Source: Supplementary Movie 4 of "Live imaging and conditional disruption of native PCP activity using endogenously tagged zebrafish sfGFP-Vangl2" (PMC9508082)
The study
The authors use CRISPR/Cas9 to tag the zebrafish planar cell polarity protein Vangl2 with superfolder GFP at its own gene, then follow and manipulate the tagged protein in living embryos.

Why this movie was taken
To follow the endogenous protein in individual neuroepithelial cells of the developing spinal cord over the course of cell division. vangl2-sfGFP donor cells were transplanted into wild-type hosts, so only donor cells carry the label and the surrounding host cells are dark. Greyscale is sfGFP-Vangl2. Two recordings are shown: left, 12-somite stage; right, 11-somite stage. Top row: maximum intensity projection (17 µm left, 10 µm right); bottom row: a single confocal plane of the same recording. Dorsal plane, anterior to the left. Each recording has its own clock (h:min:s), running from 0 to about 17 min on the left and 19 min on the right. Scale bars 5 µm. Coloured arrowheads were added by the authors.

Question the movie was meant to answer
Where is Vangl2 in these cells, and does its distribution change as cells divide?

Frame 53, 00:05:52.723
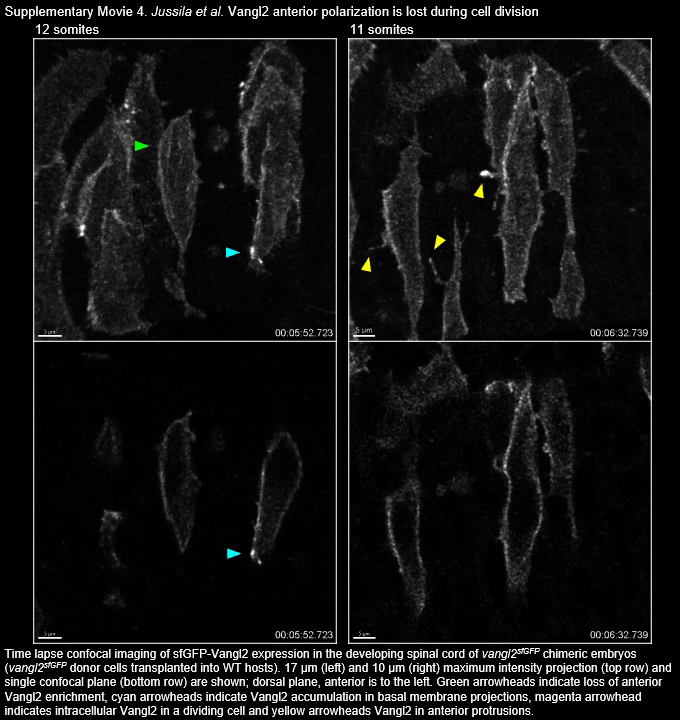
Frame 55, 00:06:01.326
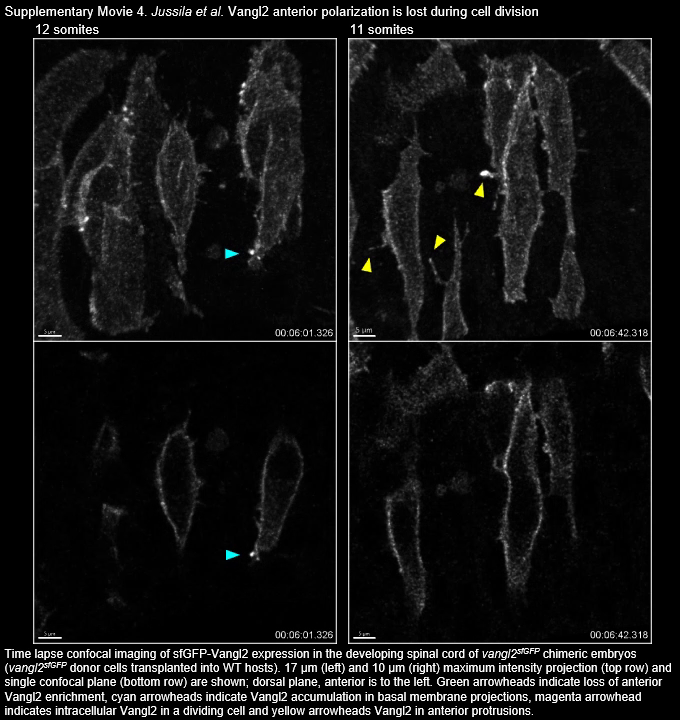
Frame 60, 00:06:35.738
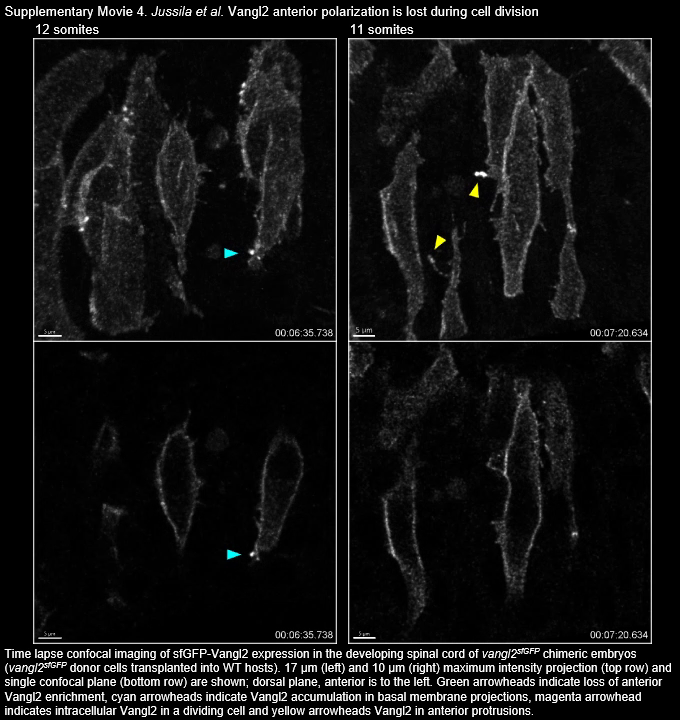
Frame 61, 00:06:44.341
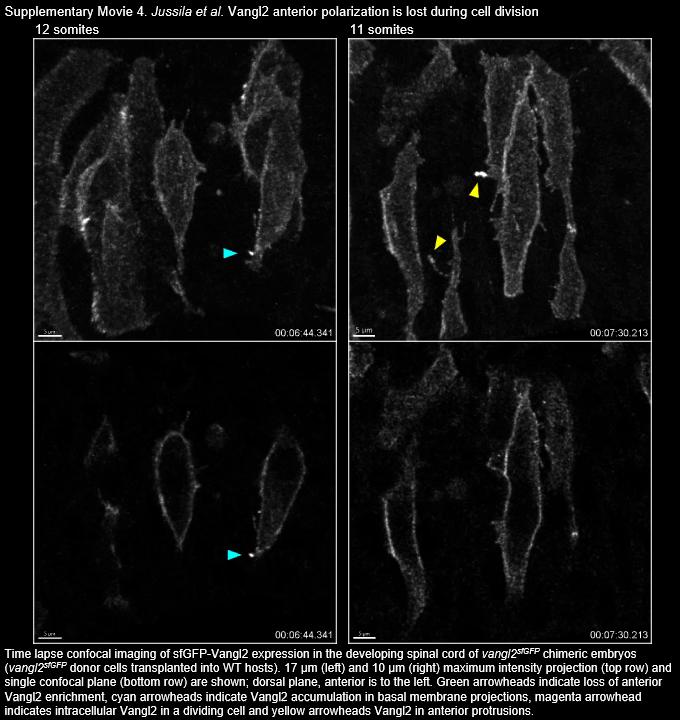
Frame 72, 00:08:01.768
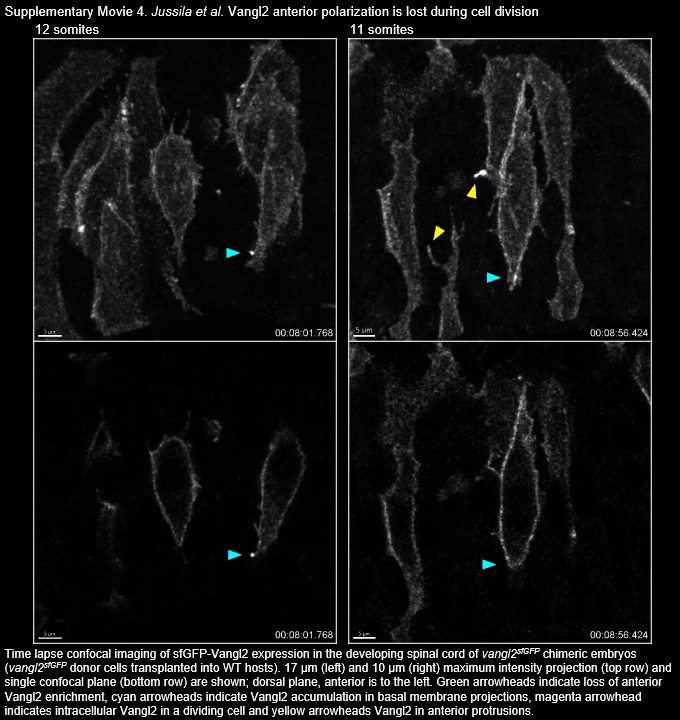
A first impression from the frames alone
Anterior bias disappears mainly because the posterior edge brightens. Between about 5:18 and 7:27 the ratio falls from roughly 1.5-1.8 to parity, yet the anterior line below the shoulder dims little while the posterior edge rises. No convincing internal Vangl2 is seen then. Bulk endocytosis predicts anterior dimming, so lateral spread or posterior delivery is a better fit; this is inference. Membrane crowding or steeper edges in a shortening cell could also brighten the posterior side.

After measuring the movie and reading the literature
Polarity protein evens out as one cell rounds
In one of three dividing zebrafish spinal-cord cells that could be compared, the back edge brightened for a polarity protein that normally marks the front edge, but that cell was shortening and its back wall turning upright at the same moment, so movement of the protein is not shown.

Vangl2 normally sits more on the anterior face of zebrafish neuroepithelial cells. The paper reports that this asymmetry is lost on rounding while Vangl2 stays on the membrane without significant endocytosis. The first reader added that the bias goes because the posterior edge brightens, and favoured lateral spread or posterior delivery.

What speaks against it comes first. The decisive tests (membrane marker, full stacks, photoconversion) cannot be run here. The possible one, repetition, fails: the brightening is in 1 of 3 comparable dividing cells. Cell B, in the same recording, has an unchanged posterior (x0.99) and loses bias partly through anterior dimming (integrated x0.78). The Movie 3 cell has no posterior rise (x0.92), though its erratic starting ratio makes it a weak test. Cell C, with little bias to lose, gains only x1.16 in integrated posterior signal.

In the marked cell A the rise is real. Over the middle half of the cell the posterior edge gains x1.68 in peak and x1.44 in integrated signal; the anterior is flat (x0.99, x0.97). Bleaching is small. But there is only one true image per ~43 s, the posterior value jumps by up to 16 units between images, and the ratio returns to about 1.35 by frame 130.

'The anterior dims little' is an average: at nuclear level it falls x0.78, basally it rises x1.38, and in the projection it falls x0.87 while the posterior rises x1.33, gradually. The brightest anterior patch has mostly gone by 2:43, before the posterior moves.

Geometry changes too. The posterior wall is an oblique sheet until frame 51 and a thinner, upright line from frame 58. As the cell shortens by a third, edge signal times length stays at x0.95 posteriorly but drops to x0.65 anteriorly. I infer that the posterior may only become crowded while the anterior loses protein. Against me, tilt does not readily raise integrated signal, and a rough estimate of area loss (13-22%) is too small for crowding alone. Spread therefore stays a live rival for this one cell.

Seen: the edge intensities, the wall change, the shortening. Untested: any movement, delivery or removal of Vangl2. Mean interior signal does not rise above its starting level, but modest uptake is not excluded.

The nearest paper is the source itself; figures 2, 3 and Supplementary Fig. 3 follow no division. My searches found no edge-by-edge account. What is left is a single-cell measurement that does not generalise.

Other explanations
1. Lateral spread of anterior Vangl2 (about 25%, cell A only). For: nuclear anterior x0.78 while posterior and both basal zones rise; projection reciprocal (x0.87, x1.33); shoulder patch fades; area loss looks too small for crowding alone. Against: movement not traced; cell B and Movie 3 show no posterior rise; shoulder fades minutes earlier.
2. Delivery of Vangl2 to the posterior edge (about 5%). For: integrated edge x1.44. Against: posterior signal x length flat (x0.95); no carriers seen.
3. Anterior removal by endocytosis (about 5%). For: anterior signal x length x0.65; in cell B the anterior falls (integrated x0.78) with the posterior unchanged, which is the pattern removal predicts. Against: mean interior signal in cell A does not rise (7.8-10.8 before, 5.0-8.8 from frame 58), but early values include the oblique sheet and late ones creep from 5.0 to 8.8, so modest uptake is not excluded; the authors mark puncta from 8:10.
4. Drift of the imaged plane (about 5%). For: large image-to-image jumps. Against: the projection changes in the same direction.

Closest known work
Nearest: PMC9508082 (source, opened): same cell; reports loss of asymmetry with Vangl2 kept on the membrane. Left as new: only the edge-by-edge measurement in one cell, and its failure to repeat. It also cites work I did not open: exogenous Prickle-GFP asymmetry lost on division in zebrafish, and mouse epidermis where PCP proteins are internalised or persist polarised.
PMC5431842 (opened, passages): mouse skin mitotic cells with unipolar or bipolar Fz6/Celsr1 asymmetry; different tissue and proteins, immunostained sections.
PMC7132200 (opened, passages): E-cadherin downregulated on mitotic rounding of Drosophila pseudostratified cells, where shape change may spread junctions and favour endocytosis; not Vangl2.
PMC6115189 (opened, passages): PCP dynamics in Xenopus neural plate; the search for mitosis words found only a reference title.

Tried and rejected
Against the finding:
- Cell B, frames 3-77 vs 116-148: anterior peak x0.87, integrated x0.78; posterior x0.99 and x0.99. Peak ratio 1.28-1.65 after rounding (before: 1.69); integrated 1.68 falling to 1.06.
- Movie 3 cell, frames 3-47 vs 87-128: posterior x0.92, integrated x0.97; anterior x1.18, x0.99. Ratio 0.87-1.74 before, 1.05-1.88 after.
For it, weakly: cell C, posterior integrated x1.16 with anterior x0.94, but peaks barely change (x1.07, x1.02), and it touches labelled neighbours.

Against my own shape reading: integrated rise x1.44; estimated area loss of only 13-22% (16.0k to 13.9k to 12.5k px2, assuming a spheroid; true thickness unknown).

Other checks: bleaching rejected. Fixed corridor for cell B clipped, replaced by sectors and rays. Non-dividing control: fixed rows ran into the oblique basal end, so its ratio swings (0.63-1.38) are not a clean control. LifeAct in Movie 3 rejected as a membrane marker.

